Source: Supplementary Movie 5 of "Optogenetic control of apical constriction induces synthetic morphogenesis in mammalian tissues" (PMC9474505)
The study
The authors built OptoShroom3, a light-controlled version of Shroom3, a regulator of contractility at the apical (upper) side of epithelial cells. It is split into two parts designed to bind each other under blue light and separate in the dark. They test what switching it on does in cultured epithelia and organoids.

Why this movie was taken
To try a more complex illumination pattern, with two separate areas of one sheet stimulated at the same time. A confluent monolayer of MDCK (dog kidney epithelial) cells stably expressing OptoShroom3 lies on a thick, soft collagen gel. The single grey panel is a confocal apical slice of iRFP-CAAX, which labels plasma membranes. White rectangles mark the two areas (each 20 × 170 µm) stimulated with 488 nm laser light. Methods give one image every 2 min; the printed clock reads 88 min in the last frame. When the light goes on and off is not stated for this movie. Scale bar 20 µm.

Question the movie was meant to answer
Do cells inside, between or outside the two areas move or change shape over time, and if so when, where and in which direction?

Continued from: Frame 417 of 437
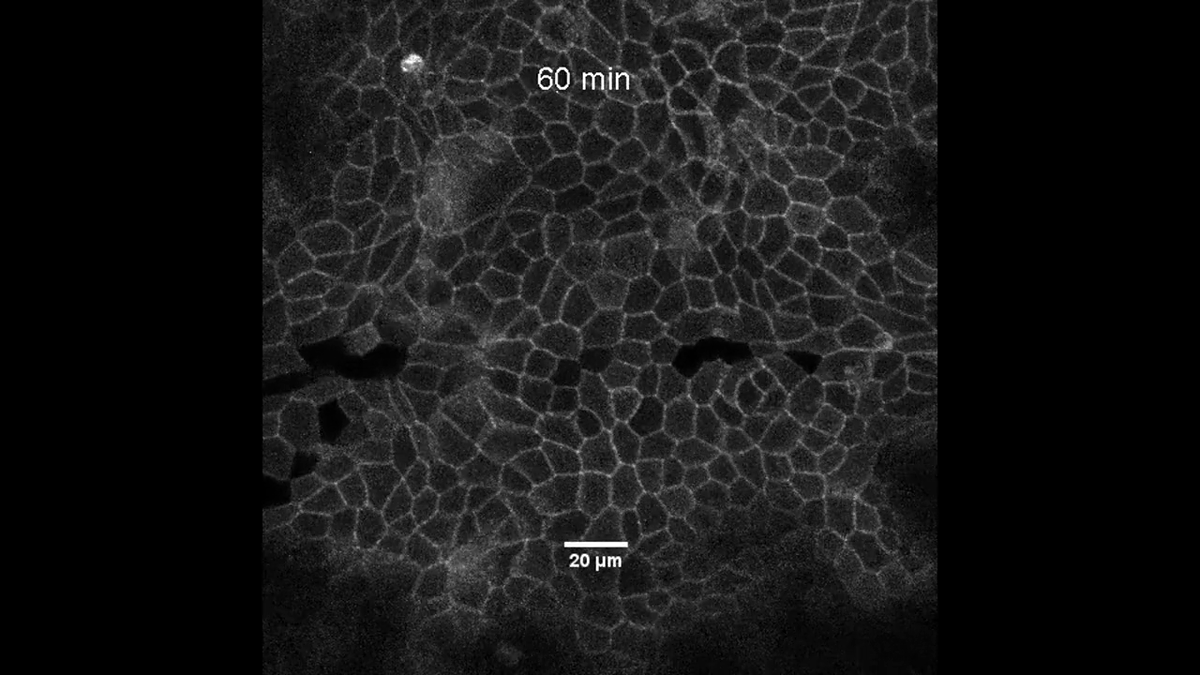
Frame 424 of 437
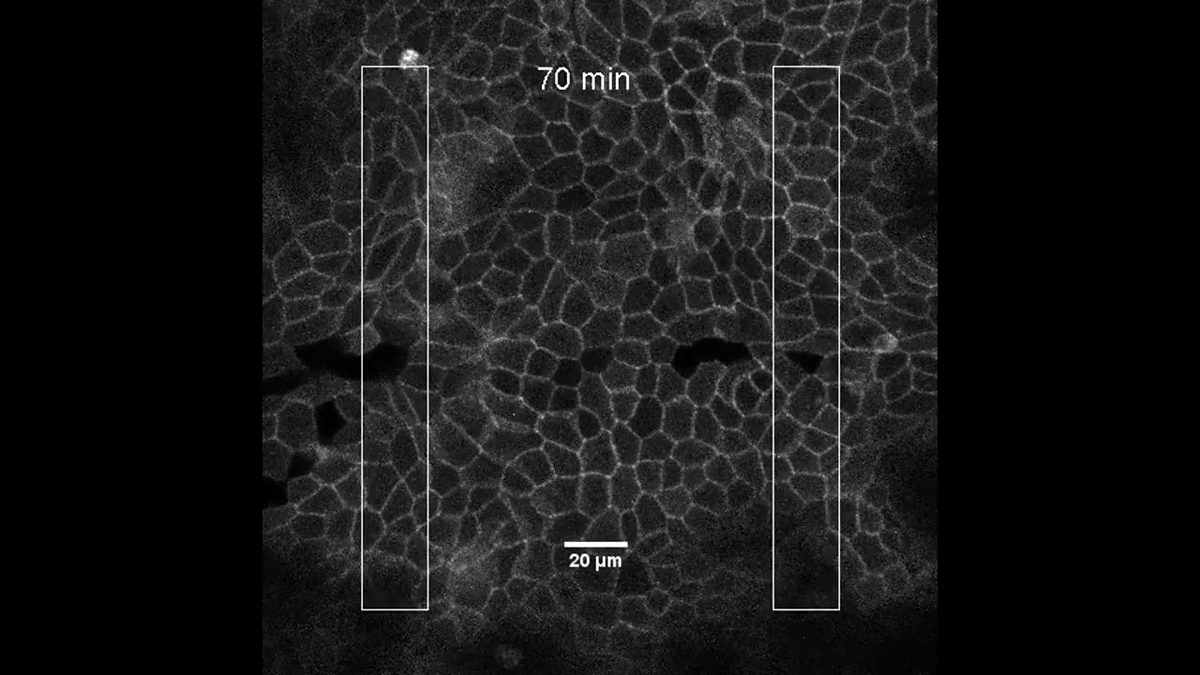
The strips go through their second release in this replay, and the recoil mirrors the pull on both sides of each strip. With the rectangles absent after 58 min, OptoShroom3 pairs probably separate and myosin force decays, so the deformed sheet and gel draw tissue back. Recoil has begun by 62 min and most of it is done by 66, with little change through 68, suggesting tension falls within a few minutes to a new balance. Tissue beyond the first strip slides out about 0.9 µm to its resting place, and the small signal-free patch there about 1 µm. Tissue beyond the far strip moves out by about 0.8-0.9 µm, leaving about 1 µm unrecovered. On the inner sides, cells retreat toward the midline by about 0.4 µm at the first strip and 0.6 µm at the far one, so the stretch between falls to about 1.6%. The inner end of the first strip's large patch holds, a local exception.

At 70 min the rectangles return, with no inward movement yet.

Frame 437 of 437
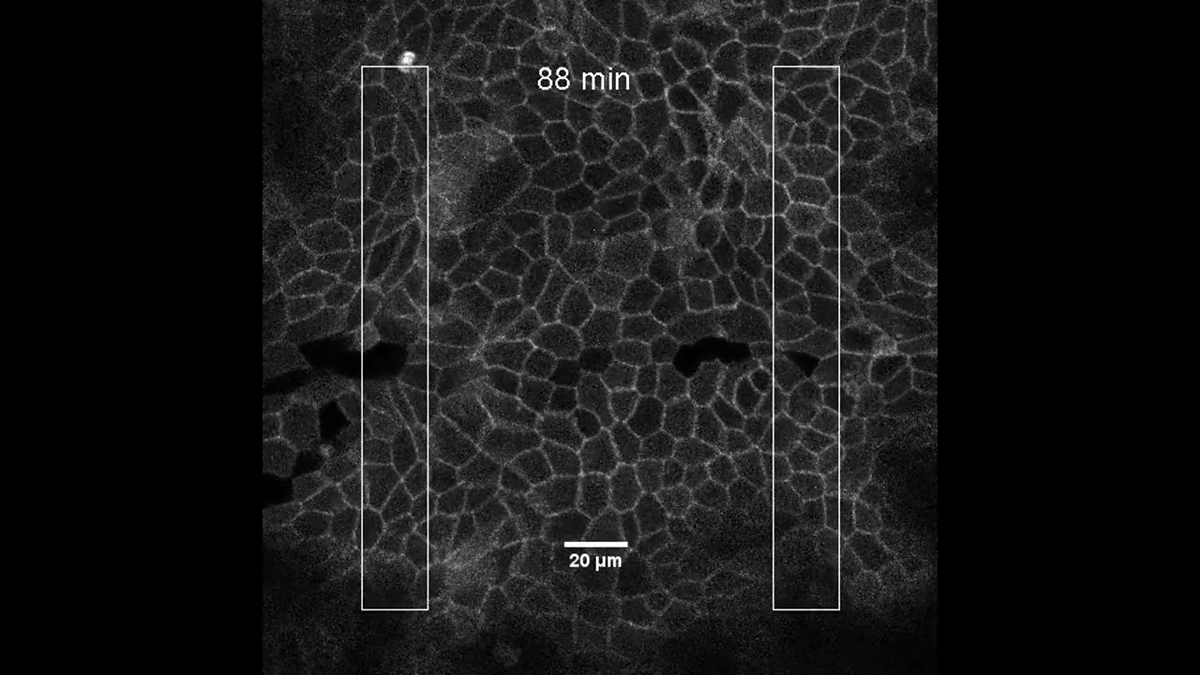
OptoShroom3 probably rebuilds myosin force for the third time, and both strips again draw tissue in from both sides. With the rectangles on throughout, movement is already visible at 72 min and most of the pull is done by 80; it then creeps on to 88. By the end, cells inside have about 10% less apical area than at rest and each strip is about 2 µm narrower. Tissue beyond the first strip lies about 0.9 µm in, and tissue beyond the far strip about 1.9 µm in the opposite direction. Between them, the sides of the sheet sit about 1.3 µm toward the first strip and 0.8 µm toward the far strip, so the cells between are stretched by about 3% around a nearly still midline.

Across the three light periods, then, cells inside constrict and partly re-expand, neighbours on both sides are pulled toward the strips and partly recoil, and cells between are stretched in step. All this comes from one replayed sheet without an unswitchable control, so the OptoShroom3 link rests on timing, repetition and convergence on two lines.

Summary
MDCK cells share tension through their apical junctions, so contraction in one group should pull on its neighbours. Blue light should rejoin OptoShroom3, bringing Rho kinase to apical actin and activating myosin. The sheet was steady from 0 to 10 min. Rectangles, presumably marking light, were drawn from 10 to 28, 40 to 58 and 70 to 88 min. In each period, cells inside both strips lost apical area, about 4% within the first 2 min and 8-10% by the end of a pulse, and the sheet converged on each strip from both sides by about 1-2 µm. The unlit cells between were stretched by 2-3%, around a nearly still midline. In the gaps, recoil began within about 2-4 min and was mostly over by 8-10. It was complete beyond the first strip, about half beyond the far strip, and partial elsewhere. Three cells divided outside the strips by 28 min. The clip shows this one 88-min sequence three times, so the replays are not independent repeats.

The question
Largely answered. Cells inside both strips narrowed in every drawn period and partly re-expanded between them; each strip ended about 2 µm narrower than at rest (strained and resting sheets meet at 312-313 and 374-376). Cells outside moved toward the strips, by about 0.8-0.9 µm beyond the first and 1.7-1.9 µm beyond the far strip (frames 259-270, 280-291, 301-312). Cells between moved outward toward the nearer strip, by about 0.8-1.3 µm, so the middle stretched, then relaxed by about half in each gap (frames 273-278, 294-299). Movement was visible in the first image after the rectangles appeared. Timing, repetition and convergence on two lines fit OptoShroom3 contraction and rule out simple drift, but light timing is inferred from the rectangles, one sheet is shown, and there is no unswitchable control. An apical slice cannot separate height changes from focus shifts.

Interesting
First, the unlit cells between the strips act as a spring: stretch rises to 2.4%, 3.2% and 3.1% under light and falls to 1.2% and 1.6% between. I am confident of the pattern. The far strip is pulled in more from outside than from the middle, perhaps because the middle is loaded from both sides, or because local stiffness differs. Lighting one strip alone in the same sheet should free its inner side, and tracked beads in the gel would map the forces.

Second, the response has a fast start and a slow tail, and recoil is incomplete in most places. Pairing takes seconds in other work (PMC10393062), so myosin loading and yielding of sheet or gel probably set the slow part. Slow myosin turnover, junction remodelling, as in mechanical ratchets described elsewhere (PMC8061695), or plastic collagen could leave the residue. I am fairly confident it is partial. Faster imaging, longer darkness, a myosin inhibitor or laser cuts would separate these.

Third, two probable extrusions, one between the strips and one beyond the far strip, start before the rectangles appear. The latter changes from ring to spot to a broad bright profile, perhaps by rising through the slice. Confidence is low to moderate. Z-stacks with a caspase reporter would test this, and counts in lit and unlit sheets would show whether pulling alters extrusion.

